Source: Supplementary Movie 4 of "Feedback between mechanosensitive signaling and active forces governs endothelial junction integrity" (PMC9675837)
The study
The authors combine a chemo-mechanical computer model with imaging of cultured human umbilical vein endothelial cells (HUVECs) to ask how cell contractility, actin polymerization and VE-cadherin adhesion affect the junctions between neighbouring cells.

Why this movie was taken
It is one of two live recordings of cells given Y-27632, an inhibitor of Rho-kinase (ROCK), which acts downstream of RhoA to promote myosin activity. HUVECs on collagen-coated glass express GFP-tagged VE-cadherin (green, the adhesion protein of adherens junctions) and LifeAct (red, a reporter of filamentous actin). One field, both colours overlaid; single-slice spinning-disk confocal imaging at 37 °C. One frame per minute, with a printed clock running from 0 to 70 min. According to the methods, the drug (50 µM) was added in a pause between the ninth and tenth frames, so the first frames are untreated; a "+Y27632" label is printed in the treated part. Scale bar 10 µm.

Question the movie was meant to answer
What happens to VE-cadherin at the cell borders, to the actin structures and to cell-cell contact when ROCK is inhibited?

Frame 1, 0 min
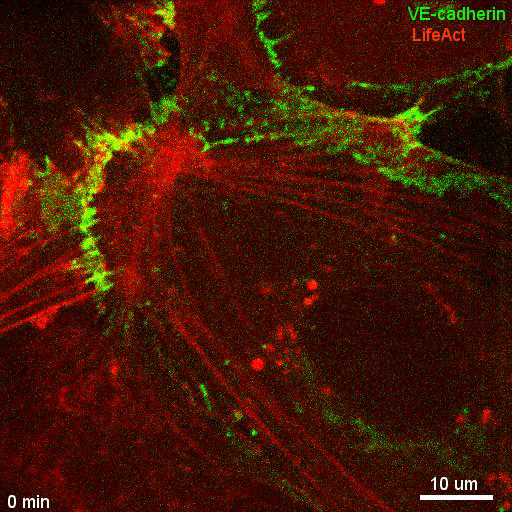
These endothelial cells form a sheet like the lining of a vessel, held together by VE-cadherin, which binds VE-cadherin on the neighbouring cell and connects through catenins to actin inside. The junction balances two actin activities: myosin on actin bundles pulls on it, while polymerizing actin pushes membrane outward and lets neighbours overlap and form new bonds. ROCK supports the pull by keeping myosin light chain phosphorylated, so Y-27632 will test what the border does when that tension drops while polymerization can continue.

The cells are still untreated, and they look contractile. Long stress fibres fan out from an actin-dense focus in the large central cell, close to its border, and thick bundles in the neighbour to its left run nearly end-on into the junction. There VE-cadherin forms a serrated line of short, bright teeth, as expected where fibres pull across a contact. Along the upper right border it spreads instead into a broad mesh, probably where the two cells overlap. Contact is incomplete: dark, apparently cell-free openings lie beside the upper junction and beyond the bright VE-cadherin corner at the right. The lower borders are faint and broken, though low reporter expression or a junction outside this optical slice could also explain that. Tension itself is inferred here from architecture, not measured.

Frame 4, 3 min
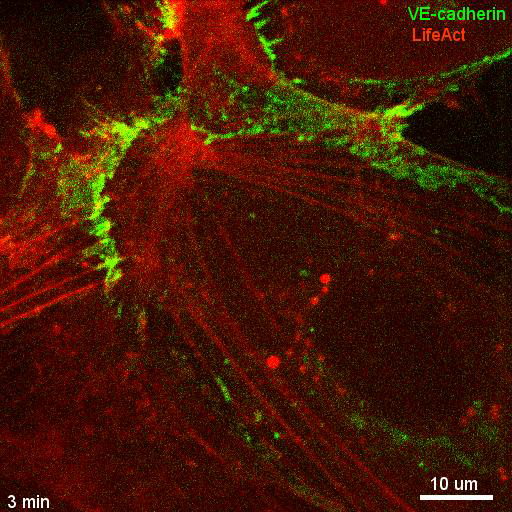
Without any drug, the sheet is already remodelling as its cells pull against one another. The left junction has moved about 2 µm toward the central cell over three minutes, taking its VE-cadherin teeth with it, and the cell's internal vesicles shift the same way. The VE-cadherin corner at the right moves the opposite way, so the opening beyond it widens slightly. Such converging motion can't be stage drift alone and probably reflects myosin-driven contraction, though the force itself is unseen.

Peripheral actin turns over faster than the junctions, while the main bundles hold. The central cell's dense focus and the fibres descending from it vary by only a few per cent, but LifeAct in the narrow cell above rises by more than half, either as actin concentrates there or as that cell thickens in this slice. In the left neighbour, actin-rich protrusions, probably ruffles, reshape within a minute or two, and one beside the lower stress fibres disappears. Those fibres still run end-on into the toothed junction, and the broad VE-cadherin mesh persists. This sets the baseline: border shifts of a micrometre or two cannot by themselves be credited to Y-27632.

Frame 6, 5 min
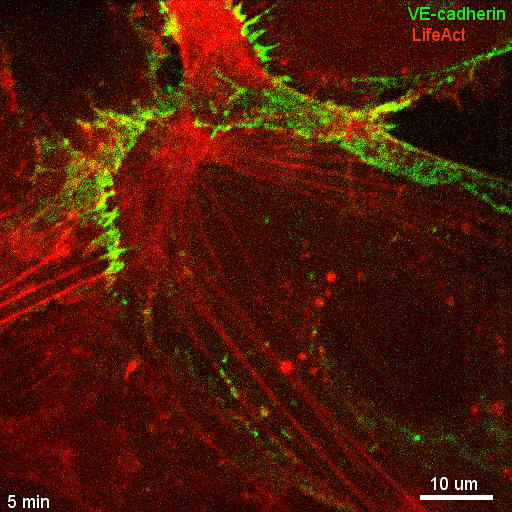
Still without drug, the sheet keeps drawing inward, and the narrow upper cell now looks especially contractile. Its right-hand border shifts about 2 µm toward its own midline while the VE-cadherin teeth there stand out as long spikes pointing into the neighbour, and its LifeAct climbs steadily from minute to minute. Myosin pulling on anchored adhesions probably narrows the cell and concentrates its actin, though thickening in this optical slice would also raise the signal.

The VE-cadherin corner at the right retreats another 2 µm or so, widening the opening, and the left junction advances about 1 µm into the central cell with its teeth and end-on fibres intact. Behind it, the left neighbour's VE-cadherin patch loosens into a more open lattice, perhaps as the overlap rearranges. The earlier ruffle there is gone.

The central focus and its fibres stay about as dense as at the start, so the contractile centre of that cell is steady while its neighbours shift.

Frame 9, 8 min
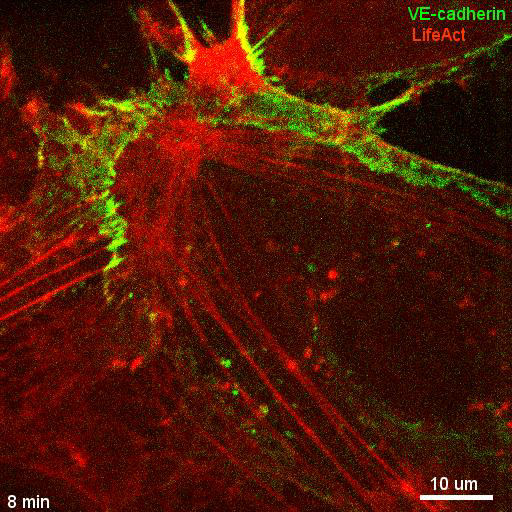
The narrow upper cell gives way abruptly, still before the drug. Up to 7 min its actin-rich body fills the space between its two borders; one minute later it has pulled at least 5 µm back toward the central cell, leaving a dark gap. Two strands rich in VE-cadherin and LifeAct still tether it along its former flanks. After the build-up of the previous minutes, so fast a collapse suggests tension outran the attachments holding the cell out, probably to the substrate, while the cadherin bonds partly held. Tearing or a focus jump is less likely to leave such sharp tethers.

The loss of contact spreads: a small new hole opens beside the right-hand corner, separated from the larger opening by a taut VE-cadherin strand. The left junction has nearly stopped advancing, and its teeth and end-on fibres persist as the surrounding ruffles thin. Gaps therefore form spontaneously here, so later gap changes must be judged against an already failing contact.

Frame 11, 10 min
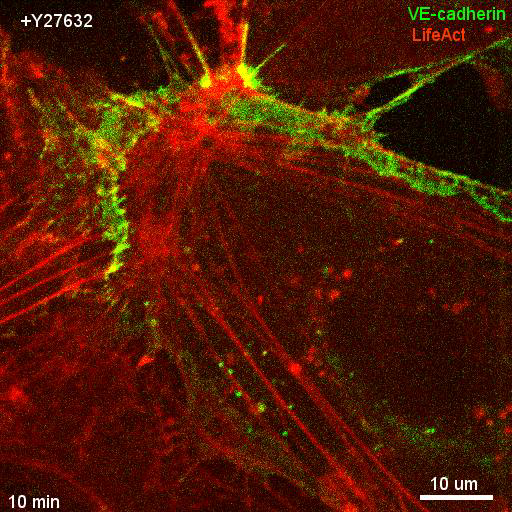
The cells now enter Y-27632, but most of their actomyosin machinery is still standing. The label first appears at 10 min, and the field changes more between 9 and 10 min than at any other early step, so the pause for drug addition probably falls there; its length, and so the true exposure, is hidden.

The upper cell keeps collapsing, its actin-dense front shrinking about 4 µm toward the central cell while its two cadherin-rich tethers stay straight. This continues the retraction that began untreated, so it can't be credited to the drug. The small hole beside the right corner also lengthens between two fine VE-cadherin strands.

Between 9 and 10 min the left junction's coarse teeth become finer and its upper patch reorganizes, with LifeAct gathering there. The left neighbour's end-on fibres dim somewhat, yet the long fibres persist and the central focus keeps its density. Falling myosin activity may be starting to slacken the junction, but the unseen minutes of the pause and a focus shift during addition could look similar.

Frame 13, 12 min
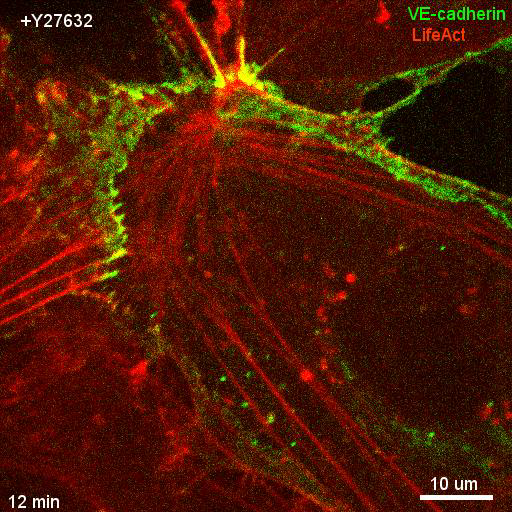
The contractile system still pulls two to three minutes into Y-27632, but its densest part begins to give way. The left neighbour's end-on fibres remain straight and bright, and VE-cadherin at their tips sharpens into separate spikes lined up with individual fibres. The dimmer fibres I read at 10 min as possible early slackening were therefore transient.

In the central cell, LifeAct in the focus drops by about a quarter between 11 and 12 min, and the broad haze between it and the left junction thins, leaving discrete fibres. The left neighbour's fibres keep their brightness through the same minute, so a focus shift of the whole field is unlikely; early loss of a contractile network fits. Above the toothed segment, VE-cadherin evens out into a broad mesh, while actin-rich loops, probably ruffles, appear behind it, consistent with continuing polymerization.

The upper cell's front keeps narrowing, its tether bases drawing about 2 µm closer. Beside the right corner, the small hole rounds up as its bordering strands merge at the far end. These cadherin contacts may be zipping together, but the large opening remains.

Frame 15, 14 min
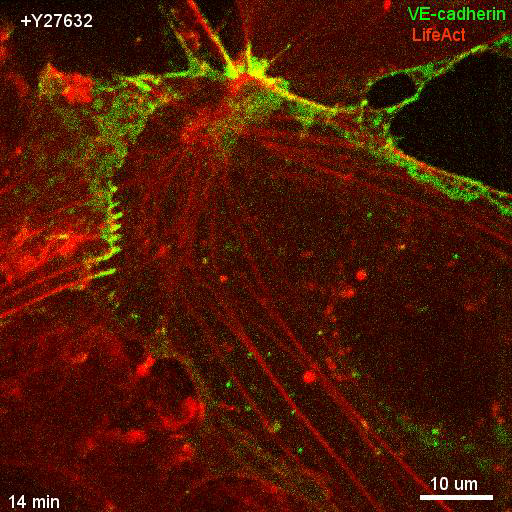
The balance may now be tipping from pulling toward pushing, four to five minutes into Y-27632. Actin-rich ruffles build up over these two minutes at three sites: beside the upper gap, over the left neighbour's end-on fibres, and in the lower-left cell along its border with the central cell. Meanwhile the end-on fibres thin or disappear under the ruffles, and fibres fanning right from the central focus dim. ROCK inhibition is known to weaken stress fibres and often favours Rac-driven ruffling, so this fits the drug, although ruffles also came and went before it.

The left junction, which had been advancing into the central cell, slips back almost 1 µm, perhaps as its traction changes. Its VE-cadherin teeth nevertheless stay sharp and regularly spaced, so adhesion outlasts the first actin changes. The mesh along the upper right border narrows and becomes patchier, while the small hole rounds up but stays open. The contact isn't yet resealing.

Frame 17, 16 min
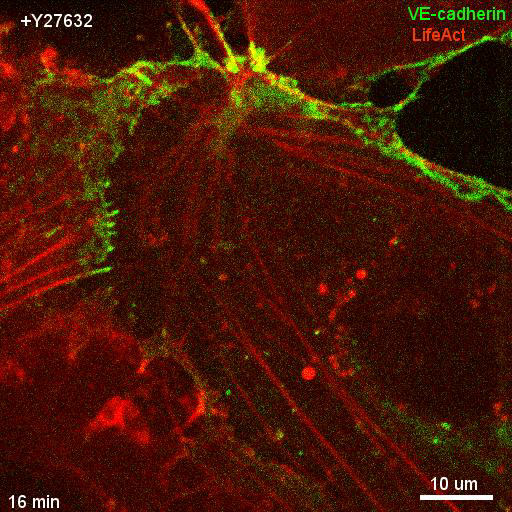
The central cell's actin network is now weakening progressively about six to seven minutes into Y-27632. Its dense focus fades at both one-minute steps and has lost more than half its LifeAct since 11 min, and many of the fibres fanning from it dim, as expected if falling myosin activity no longer holds bundles together. Before the drug the focus varied by only about a tenth, so this loss lies well outside its own fluctuation, although one cell cannot prove the cause. In the left neighbour the ruffles clear and straight end-on fibres reappear beneath them, so the loss I suggested at 14 min was at least partly masking.

The left junction slips back another 0.5–1 µm. Its VE-cadherin teeth become shorter and fainter while a diffuse mesh spreads behind them into the left neighbour, probably as lower pull lets the overlap widen.

Beside the right corner, the small hole loses its VE-cadherin rim on the left, and faint LifeAct fills that end. The cell above probably extends a lamella there, a first hint of resealing. The large opening's near edge advances only about 1 µm, within earlier fluctuations.

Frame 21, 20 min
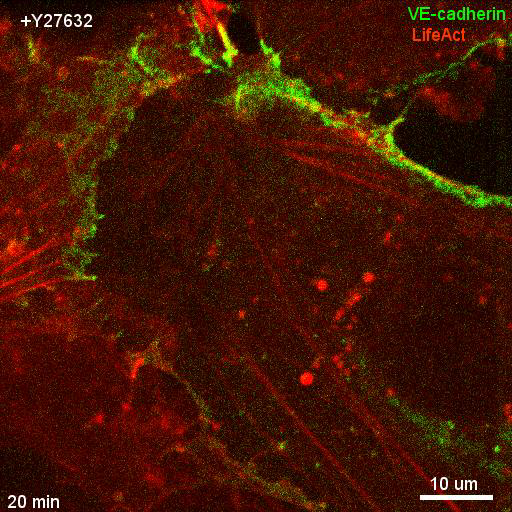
By about ten minutes into Y-27632, the central cell's contractile system is coming apart while spreading takes over at the gaps. Its actin focus fades step by step, having lost about two thirds of its LifeAct since 11 min, and the fibres below it thin. Some fibres on the right and lower side persist, as do the left neighbour's, though these too are weaker. VE-cadherin, by contrast, spreads from the foot of the two tethers as a triangular sheet over the place the focus vacated, probably a new overlap.

The left junction slips back another 2 µm or so while the central cell's vesicles barely move, and its VE-cadherin teeth give way to an irregular lattice with a few points.

The upper cells advance: a LifeAct-rich lamella largely fills the small hole and ruffles into the large opening, and actin also fills much of the dark space left of the tethers. The tether bases separate by about 1.5 µm, reversing their earlier approach, probably as tension drops, though a gap remains between them. In the lower-left cell, a bright actin mass condenses, then disperses, while faint VE-cadherin along its border becomes more continuous.

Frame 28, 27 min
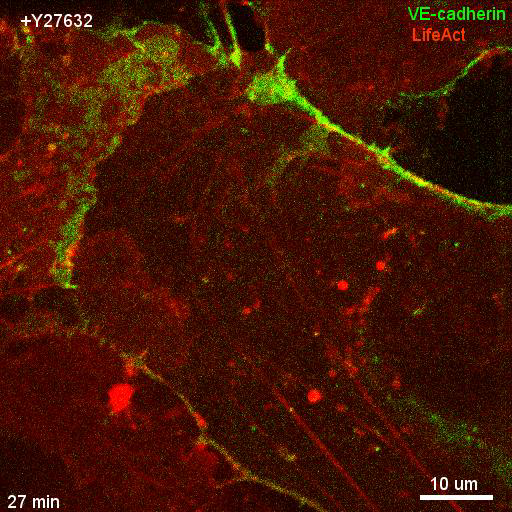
By 16–18 minutes into Y-27632, the cells have lost most of their contractile bundles, and ruffling and membrane overlap seem to take over. The left neighbour's end-on fibres, weakening since about 14 min, still show at 24 min but largely disappear by 27 min. In the central cell, two bundles beneath the upper right border dim at 25–27 min as ruffles sweep over them but stay traceable, and long fibres low in the cell thin. Ring-shaped ruffles, one about 7 µm across, flare over that cell at 25–26 min.

VE-cadherin remains and reorganizes. The left junction slips back another 2–3 µm and trades its points for a smoother band, with a broad reticulum above that looks crisper partly because focus shifts at 25 min. In TNF-α-treated HUVECs, Y-27632 likewise flattens discontinuous junctions without visibly reducing junctional VE-cadherin [PMC2845098]. The upper right border straightens into a tight line, while from 24–25 min a faint VE-cadherin sheet reaches about 9 µm beneath it into the central cell. A lobed LifeAct sheet also spreads into the central cell from its lower-left side. Both are probably neighbours' lamellae forming new overlaps. The lower-left border sharpens into a continuous line.

Recovery is uneven: ruffles enter the large opening but withdraw, the upper gap persists, and a dim area, perhaps a small gap, appears below the left junction.

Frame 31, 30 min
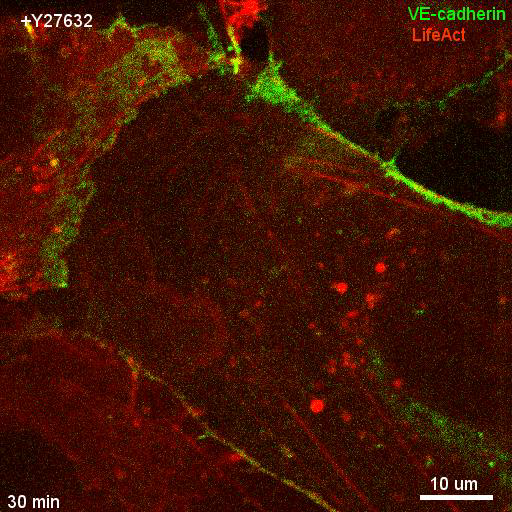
Protrusion keeps extending the overlaps about 18–21 minutes into Y-27632, while a few old actin bundles outlast ROCK inhibition. The lobed LifeAct sheet beside the lower-left border advances another 5 µm across the central cell's territory in three minutes, a speed that suits a lamella driven by polymerization.

Beneath the upper right border, the VE-cadherin extension fans into a fainter, broader sheet. Beside it, the two bundles that dimmed under ruffles at 25–27 min stand out again from 28 min in the same place and direction, nearly parallel to the border, while the older fibres low in the cell fade further. They are therefore probably survivors of the pre-drug fan, not newly assembled. Residual myosin activity or stable crosslinking could keep them; LifeAct cannot tell which.

The left junction loosens into a wider, more diffuse VE-cadherin lattice. A ruffle fills the far end of the upper gap by 30 min, whereas the one entering the large opening peaks at 29 min and largely withdraws. The small hole beside the right corner, covered since about 20 min, reopens at 28 min to about 3 µm across, and the dim zone below the left junction broadens, so sealing remains uneven.

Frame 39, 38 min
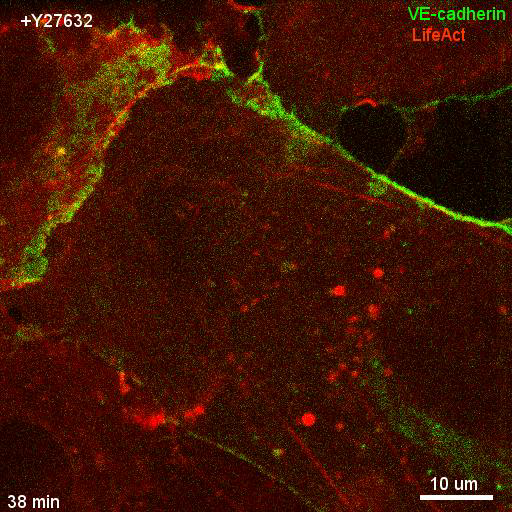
About 26–29 minutes into Y-27632, losing contractility makes the contacts mobile rather than simply sealing them. Between the left neighbour and the lower-left cell, the dim zone fills with cytoplasm and shrinks to a small dark hole, so one doubtful contact nearly closes. Above it, the left junction's lower end slips back about 4 µm. Its loose VE-cadherin lattice narrows there, while from 35 min LifeAct gathers along its rim, parallel to the contact instead of end-on.

Beside the upper right border, sealing reverses: the small hole, about 3 µm wide since 28 min, enlarges after 33 min and by 37–38 min is round, about 9 µm wide, with a thin strand separating it from the large opening. The thin lamella there probably retracted, although endothelial cells whose RhoA-driven contractility is inhibited can also open tunnels through thin cytoplasm [PMC10959525]. The VE-cadherin line below holds, smoother, with a rounded lobe replacing its spike.

The lobed sheet over the central cell fades. Instead, an arc of ruffles pushes the lower-left border back by about 4 µm, probably from the central cell, as VE-cadherin there weakens.

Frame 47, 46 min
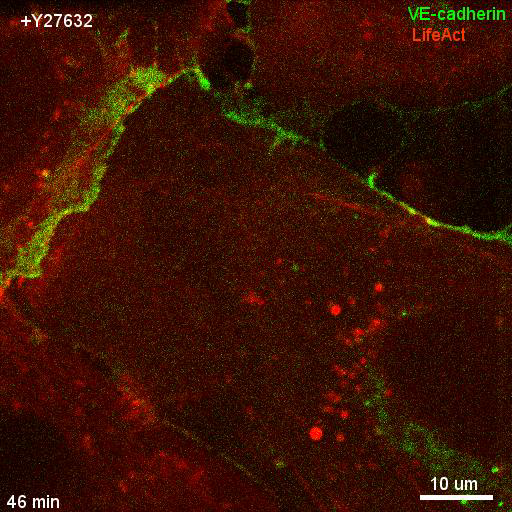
About 36–37 minutes into Y-27632, adhesion weakens selectively along the upper right border, so low ROCK activity doesn't by itself secure a contact. From 41 min VE-cadherin beside the small hole fades from a solid line to fragments, the sheet beneath it withdraws to a few spikes, and the central cell's edge falls back about 2 µm. The left junction gains VE-cadherin signal over the same minutes, so bleaching alone can't explain the loss. The strand between the two openings thins almost to nothing, leaving a VE-cadherin hook at its base, and ruffles enter the large opening without bridging it. The upper gap rounds out to about 7 µm as its tether bases part, although a LifeAct-rich bridge crosses farther out. Contacts there probably unzip because protrusions find no lasting partner.

The left neighbour's VE-cadherin lattice sharpens into a band with a continuous edge. Below it, the small hole closes. The arc of ruffles across the lower-left border collapses by 41 min, leaving a faint, straighter line, and from 42–45 min a fresh actin mass gathers on the lower-left cell's side, so protrusion there changes hands. The fibre low in the cell fades, but one near the upper right border persists, so bundle loss remains incomplete.

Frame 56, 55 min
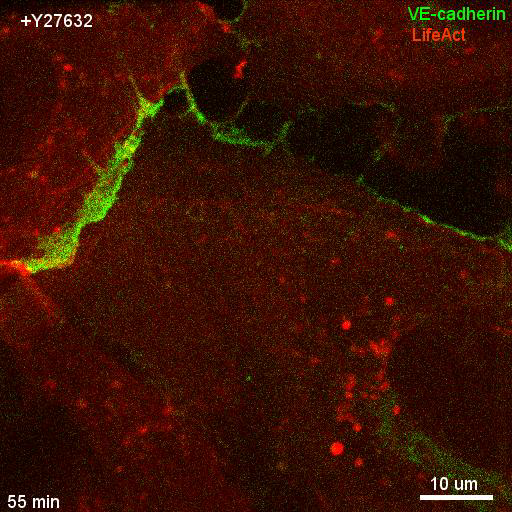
About 45 minutes into Y-27632, cells part along the upper right border while the left junction compacts. From about 48 min its broad VE-cadherin lattice narrows steadily, from a mean width of about 5.6 µm to 4.4 µm by 55 min, and brightens. Its summed signal rises by about a tenth as well, so shrinking overlap probably concentrates the cadherin already there while a little is added, unless more of the junction has entered this slice. Fine spikes trail back from it, suggesting attachment points left as membrane withdraws. The band's middle and the central cell's vesicles shift about 2–3 µm away from the left neighbour, opposite to the earlier slippage.

Along the upper right border, the central cell's edge falls back about 1–2.5 µm, most beside the holes, partly because the whole cell shifts that way. The contact opens into a chain of gaps, including a new hole at the junction's upper end, separated by strands of VE-cadherin. Bonds there hold only locally. The upper cell pushes lobes into the large opening without spanning it.

The lower-left cell ruffles forward around 49–50 min, then withdraws, leaving a dim band with almost no VE-cadherin, possibly a gap. LifeAct collects at the left three-cell corner, and a short bundle emerges there, so actin can still organize with ROCK inhibited.

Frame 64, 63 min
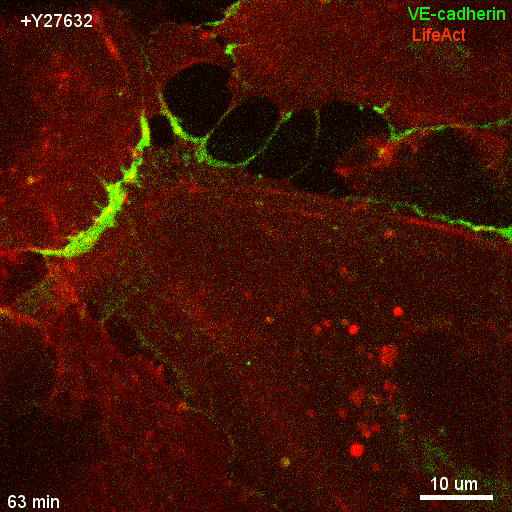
About 53–54 minutes into Y-27632, contact between the cells shrinks further, but VE-cadherin still holds them at discrete points. The left junction's band narrows stepwise, its upper segment thinning to a jagged string with short spikes on both sides and its lower end drawing out to a tapered tip. Remaining cadherin probably concentrates as overlap is lost. From about 59 min a hole opens at the adjoining three-cell corner.

Along the upper right border, the central cell's edge falls back up to another 2.5 µm beside the gaps but hardly at all farther right. It is scalloped between thin, cadherin-rich strands that now separate oval gaps. From about 58–59 min LifeAct gathers parallel to this border, so the cell still organizes edge bundles, perhaps with residual myosin activity. Much of the field sharpens at 63 min, so a focus shift may exaggerate bundles and strands.

Protrusion still competes: from 56 to 60 min thin cytoplasm covers much of the large opening's right part, where LifeAct doubles above the empty level, and by 62 min a ruffling lamella fronts it. The lower-left dim band partly fills, leaving a dark hole beside faint, renewed VE-cadherin.

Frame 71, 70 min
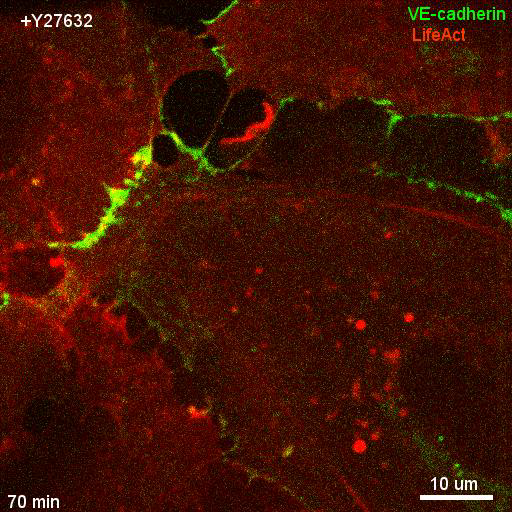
By about an hour into Y-27632, polymerization-driven spreading probably covers part of the failed upper right contact, while other contacts keep opening. From 63 to 65–66 min a ruffling lamella crosses the large opening and reaches the central cell, leaving thin cytoplasm behind. By 70 min its actin-rich front lies about 16 µm from its 63 min position, an advance of just over 2 µm per minute, past a cadherin strand and inside an oval gap. VE-cadherin lines both its flanks, so it may belong to a separate thin cell at the right, not the upper cell as I suggested. No continuous VE-cadherin yet marks the newly covered stretch: coverage precedes visible junction rebuilding. Farther right, the central cell's cadherin line advances 3–4 µm, away from its persisting edge bundle.

The left junction meanwhile thins into uneven clumps and loses about a fifth of its VE-cadherin signal from its peak near 58 min. Its corner hole rounds out, and the lower-left border becomes a chain of small holes beside a zone of speckled VE-cadherin over the central cell, perhaps the remains of an overlap. Low ROCK activity thus permits vigorous spreading without securing cadherin contacts, though this field was already failing before treatment.

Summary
Endothelial cells hold one another through VE-cadherin while myosin-driven actin bundles pull on the junction and polymerizing actin pushes membrane across it. Before the drug (0–8 min) the cells looked contractile: stress fibres ran end-on into VE-cadherin teeth, borders moved, and the upper cell abruptly retracted between 7 and 8 min. In Y-27632 the central actin focus weakened first, from 11–12 min, and had lost about two thirds of its LifeAct by 20 min; the left neighbour's end-on fibres weakened from about 14 min and were largely gone by 27 min. Two bundles along the upper right border survived much longer. Meanwhile the left junction slipped back and its teeth became a broad lattice, probably a wider overlap, while lamellae and ruffles spread elsewhere. These gains did not last. The small hole at the upper right, covered by 20 min, reopened at 28 min and was 9 µm wide by 38 min, and that border broke into gaps between cadherin strands from about 41 to 63 min. The left overlap gained VE-cadherin, compacted from about 48 min, then thinned into clumps. From 63 to 70 min a lamella covered part of the failed border while other contacts kept opening.

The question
Partly. With ROCK inhibited, the focus and most long bundles disappear (12, 20 and 27 min), although ruffling and some edge-parallel bundles remain. VE-cadherin changes from teeth to a diffuse lattice on the left and a smooth line at the upper right (20–38 min), then becomes narrow or fragmented (46–70 min). Contact first broadens locally, then is largely lost, with brief resealing. Fibre loss and tooth flattening fit the drug best: both recur in the study's other Y-27632 movie, and earlier work found the same in TNF-α-treated HUVECs [PMC2845098]. The later gaps do not: in that companion movie open spaces close and broad contacts remain at 70 min, whereas an untreated movie of the study (with another actin reporter, F-tractin) forms similar gaps between cadherin strands within an hour, with its stress fibres intact. Here the contact was already failing by 8 min. There is no vehicle control or washout, and no direct measure of tension or overlap.

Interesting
First, two actin bundles along the upper right border can be followed from before the drug through about 45 min, dimming only while ruffles cross them, and LifeAct gathers there again from 58–59 min. They outlast the end-on fibres by some 20 min. Residual myosin activity, perhaps through MRCK or MLCK, or stable crosslinking could keep them. The persistence is clear, the cause is a guess; phospho-myosin staining and added blebbistatin or MRCK inhibition would test it.

Second, junctions in the same field diverge: from 38 to 52 min VE-cadherin at the upper right falls by more than half while the left border gains signal. Earlier overlap, or a nearby gap, may set how long a contact lasts. The difference is clear, though a tilt in focus could add to it; z-stacks with differently labelled neighbours and VE-cadherin FRAP, repeated across many junctions, would test it.

Third, a lamella crosses the failed border at 63–70 min at about 2 µm per minute without forming a continuous cadherin line. Covering a gap may precede, or not require, new adhesion; in fibroblasts Y-27632 alone drives edges forward without the usual stall [PMC4766498]. Confidence is moderate, because the lamella's owner is unclear and low reporter expression could hide cadherin; mosaic labelling, VE-cadherin staining and Arp2/3 or Rac inhibition would help.

